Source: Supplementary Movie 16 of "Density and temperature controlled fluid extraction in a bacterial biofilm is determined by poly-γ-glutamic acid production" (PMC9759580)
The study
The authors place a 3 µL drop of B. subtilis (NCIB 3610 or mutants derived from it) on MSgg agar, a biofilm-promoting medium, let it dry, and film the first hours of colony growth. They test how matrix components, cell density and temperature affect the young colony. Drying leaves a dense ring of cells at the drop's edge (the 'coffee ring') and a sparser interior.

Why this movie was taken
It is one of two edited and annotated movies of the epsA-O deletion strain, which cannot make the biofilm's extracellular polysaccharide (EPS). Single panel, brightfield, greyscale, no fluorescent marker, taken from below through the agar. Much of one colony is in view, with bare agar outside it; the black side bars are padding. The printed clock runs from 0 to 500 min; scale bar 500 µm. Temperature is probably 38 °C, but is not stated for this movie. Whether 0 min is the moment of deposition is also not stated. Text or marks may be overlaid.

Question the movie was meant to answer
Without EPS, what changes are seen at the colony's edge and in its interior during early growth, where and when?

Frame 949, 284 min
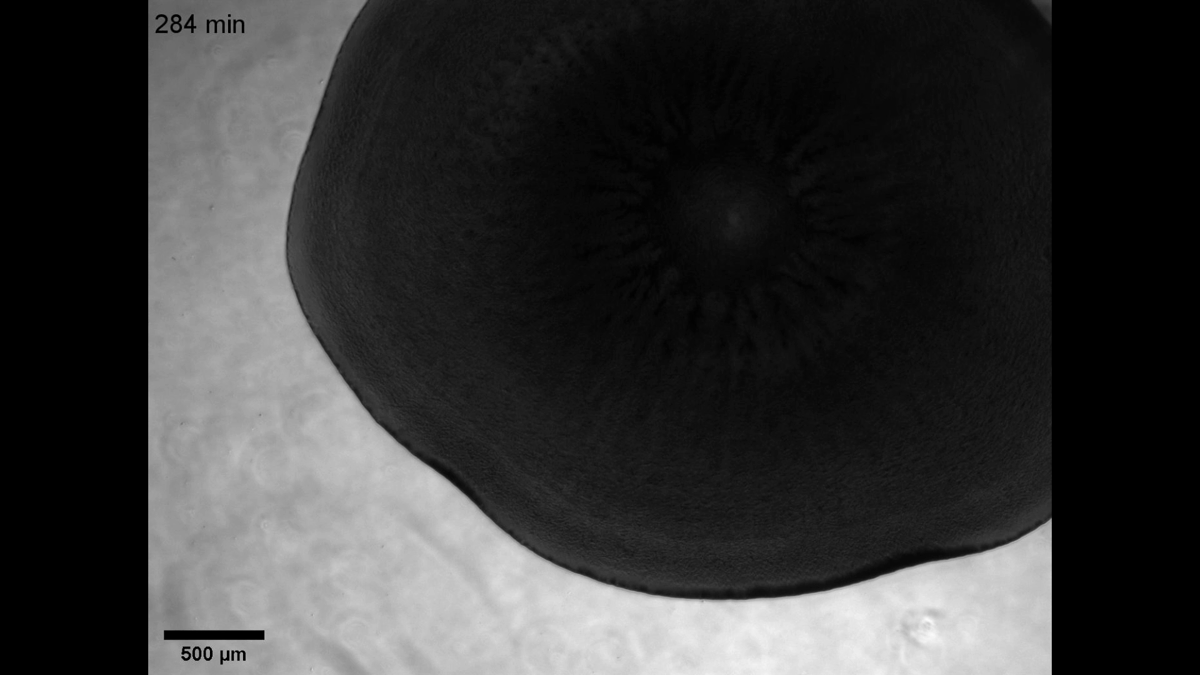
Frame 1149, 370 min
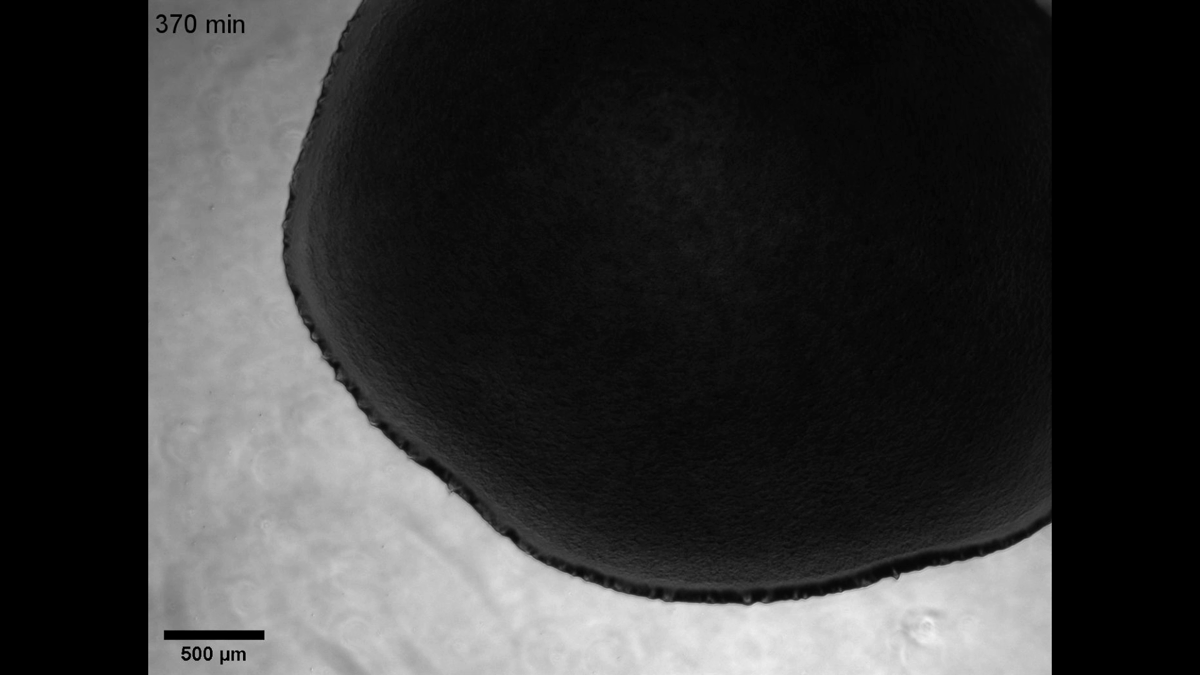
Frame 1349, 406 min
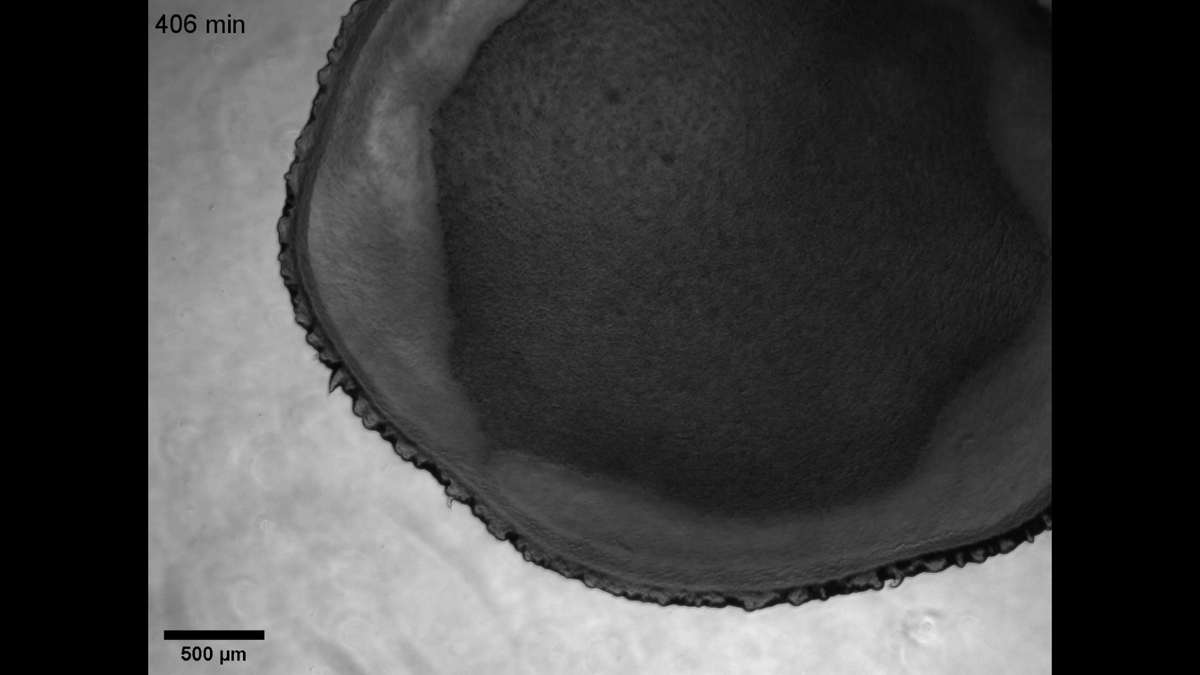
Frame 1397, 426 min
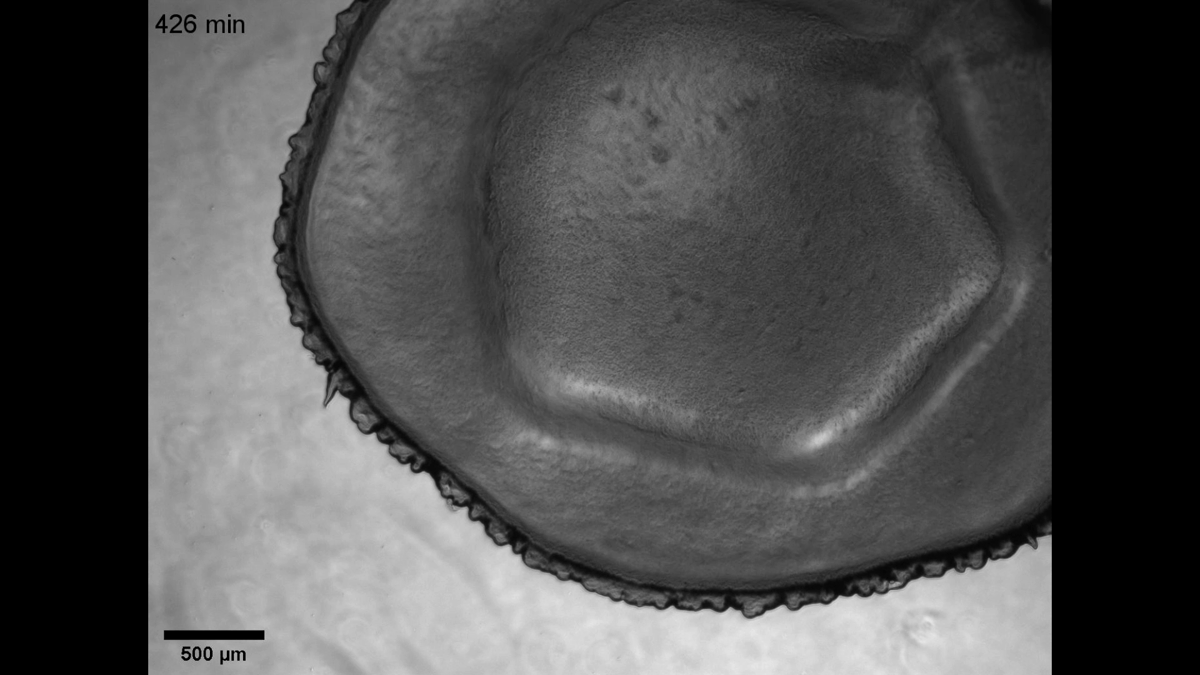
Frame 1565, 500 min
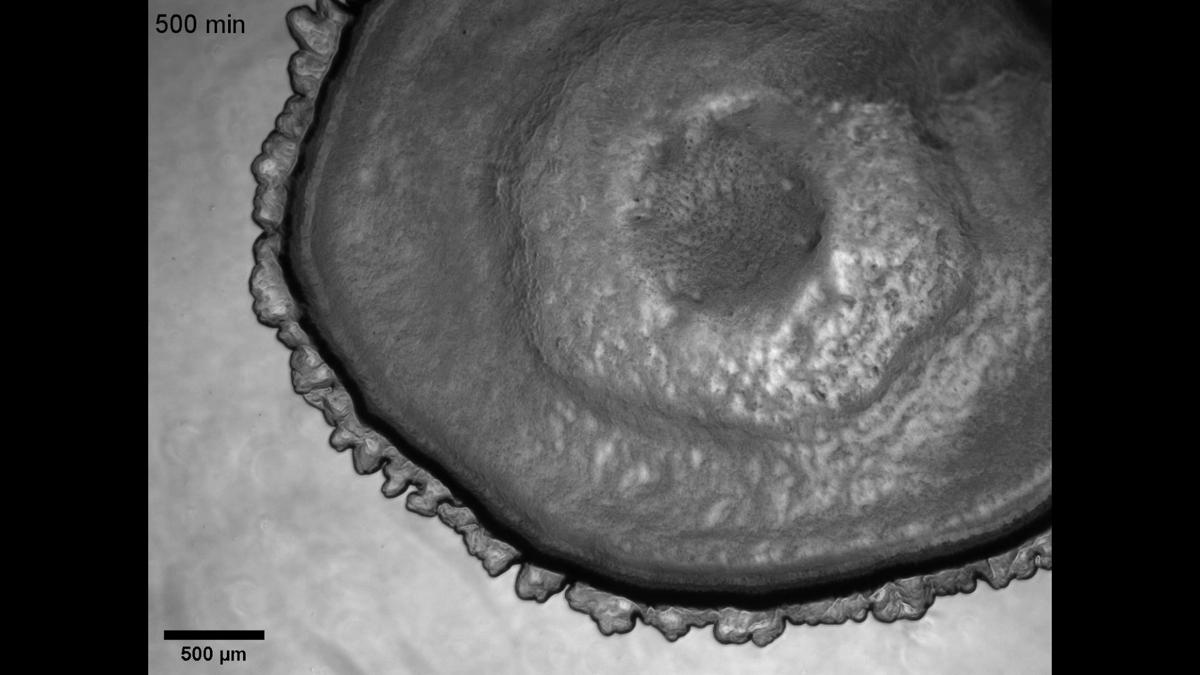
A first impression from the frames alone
The arrest front's corners seem to be set by notches in the original rim. Pale arrested zones appear first on separate convex stretches of the rim (left flank and lower right at 384 min). By 404 min the left and lower zones meet in a cusp beside the old drying notch. By 422-426 min the front is a polygon with one corner near that notch and another facing the second concavity. An inward front of constant speed starting along the whole rim should lead and round off inside an inward notch, not lag there as a corner. Separate initiation on either side, or slower arrest behind notches, fits better. Arrest would then depend on local fluid depth or drainage set by the drop's pinning hours earlier. This is inferred from one colony with few corners, and part of the rim is out of view.

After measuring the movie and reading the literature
Swimming stops last behind dents in one colony
In one matrix-deficient Bacillus colony, swimming stopped first behind outward-bulging rim and later behind dents, so the still zone closed in as a polygon whose two lasting, clearly visible corners face the two deepest dents, one closely and one only roughly.

The needed test, a second colony filmed through arrest, does not exist among the movies opened: Movies 12 and 17 are this same colony and Movie 18 ends too early. Everything below is one colony.

Late in the film the whole EPS-less colony is fluid and swarming, then cells stop. I mapped moving against still cells from frame-to-frame change, which does not rely on the pale tint. The boundary is sharp and real.

Arrest begins on separate stretches: the left apex by 382-384 min, the lower right, and the lower flank at about 396 min. The still zones merge and the swimming region becomes a polygon. Of four curvature minima in the 0-min rim, the strongest, the notch, faces a lasting corner (5 of 5 times). The lower-right concavity faces a lasting corner that is offset by 240-270 um along the rim and began further away. The upper-left dent has an intermittent one (2 of 5), and a weak concavity has none. At 414 min arrest had reached 593 um at the left apex but 213 um behind the notch. Curvature and depth correlate at r=0.69 (phase-randomised p=0.013; 0.62 and p=0.028 without the notch), but the relation weakens at broad smoothing.

A uniform front is rejected (42% of variance). A few nuclei spreading equally in all directions fit less well. Arrest moves inward at 14-21 um/min at four of five places, while its start sweeps along the rim at 38-100 um/min, which suggests a graded start. At the lower-right concavity the advance was also slow (8 um/min), so the reader's alternative of slower arrest there stays open.

The cause is untested. A thin-film proxy computed from the outline looked promising, but a dent-free circle fits as well, and the answer depends on the unseen rim. What remains is a correlation: from 300 min, but not at 0 min, the near-rim film is paler where arrest comes earlier (rho -0.59 to -0.73). Fluid depth, drainage, nutrient and oxygen cannot be separated.

The authors report the front, plot one averaged curve and, in the annotated copy, circle two nucleation sites. None of the six main figures or the supplementary images viewed shows corners or rim dependence, and the trigger is called open. The nearest outside paper opened ties arrest to EPS-secreting seeds, absent here. New is only the link between start sites, corners and rim shape. Replicate drops with imposed outlines, and film thickness at 300-380 min, would decide it.

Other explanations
1) Uniform constant-speed front from the whole rim: rejected, R2 0.42 and front bulging toward dents at 396-404 min. 2) A few chance nucleation sites with corners as collision lines: two bounded rim sources R2 0.19, four R2 0.74 (rms 4.3 min) with sources pushed to the bounds; unbounded, four nearly plane fronts R2 0.93. Meeting zones are real, and the authors circle two nucleation sites; what chance sites do not explain is the fast spread along the rim. That sites fell on convex rim by chance stays open with one colony: about 25%. 3) Uneven coffee-ring deposit: transmission at 0 min does not predict arrest (rho -0.14 at 0-80 um, 0.01 at 100-250 um); at 130 min the outermost 80 um does moderately (-0.54), so not excluded; brightfield is a poor cell counter. About 15-20%. 4) Clock set by fluid arrival: fluid-ring depth at 178-202 min does not predict arrest depth (rho -0.26 to 0.10) but does at 216-240 min (0.71-0.90); much of that can be a rounding fluid front inside a dented rim. 5) Arrest depends on distance from the colony centre as well as from the rim, with no role for dents as such: not excluded, since the circle proxy fits as well as the dented one. 6) Illumination gradient or tilt: linear x,y added to distance gives only R2 0.50. 7) Optical artefact: rejected, boundary is in activity.

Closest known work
Nearest opened: PMC9759580 (the source; text and all six main figures): same colony, same front, two nucleation sites marked. Left as new: the place of those sites relative to rim shape, and the corners facing dents. Nearest opened outside paper: PMC9200279 (passages): B. subtilis swarm-to-biofilm change by nucleation of stationary aggregates seeded by EPS-producing cells, almost absent in a mutant lacking EPS; differs because this colony has no EPS and arrest starts near the rim. Abstract only, not opened: PMC6299137 (UV-made passive domains in Serratia swarms, boundary erodes), PMC6491038 (thin-film theory of swarms and films), PMC11047097 (substrate geometry in E. coli biofilms).

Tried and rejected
My first support for a thin film behind bulges failed its control: a circle without dents fits as well, and the result depends on the unseen rim. My first count of three corners matching three dents failed on contour curvature: two are lasting and the upper-left one is intermittent. Radial fluid-front segmentation jumped between edges and was dropped. Absolute-intensity fluid depth fails on the left at 240 min. Contours after about 430 min are ragged. Unbounded point sources degenerate. The wild-type folder could not be viewed and its arrest was not measured. Six literature searches gave no paper with this link.

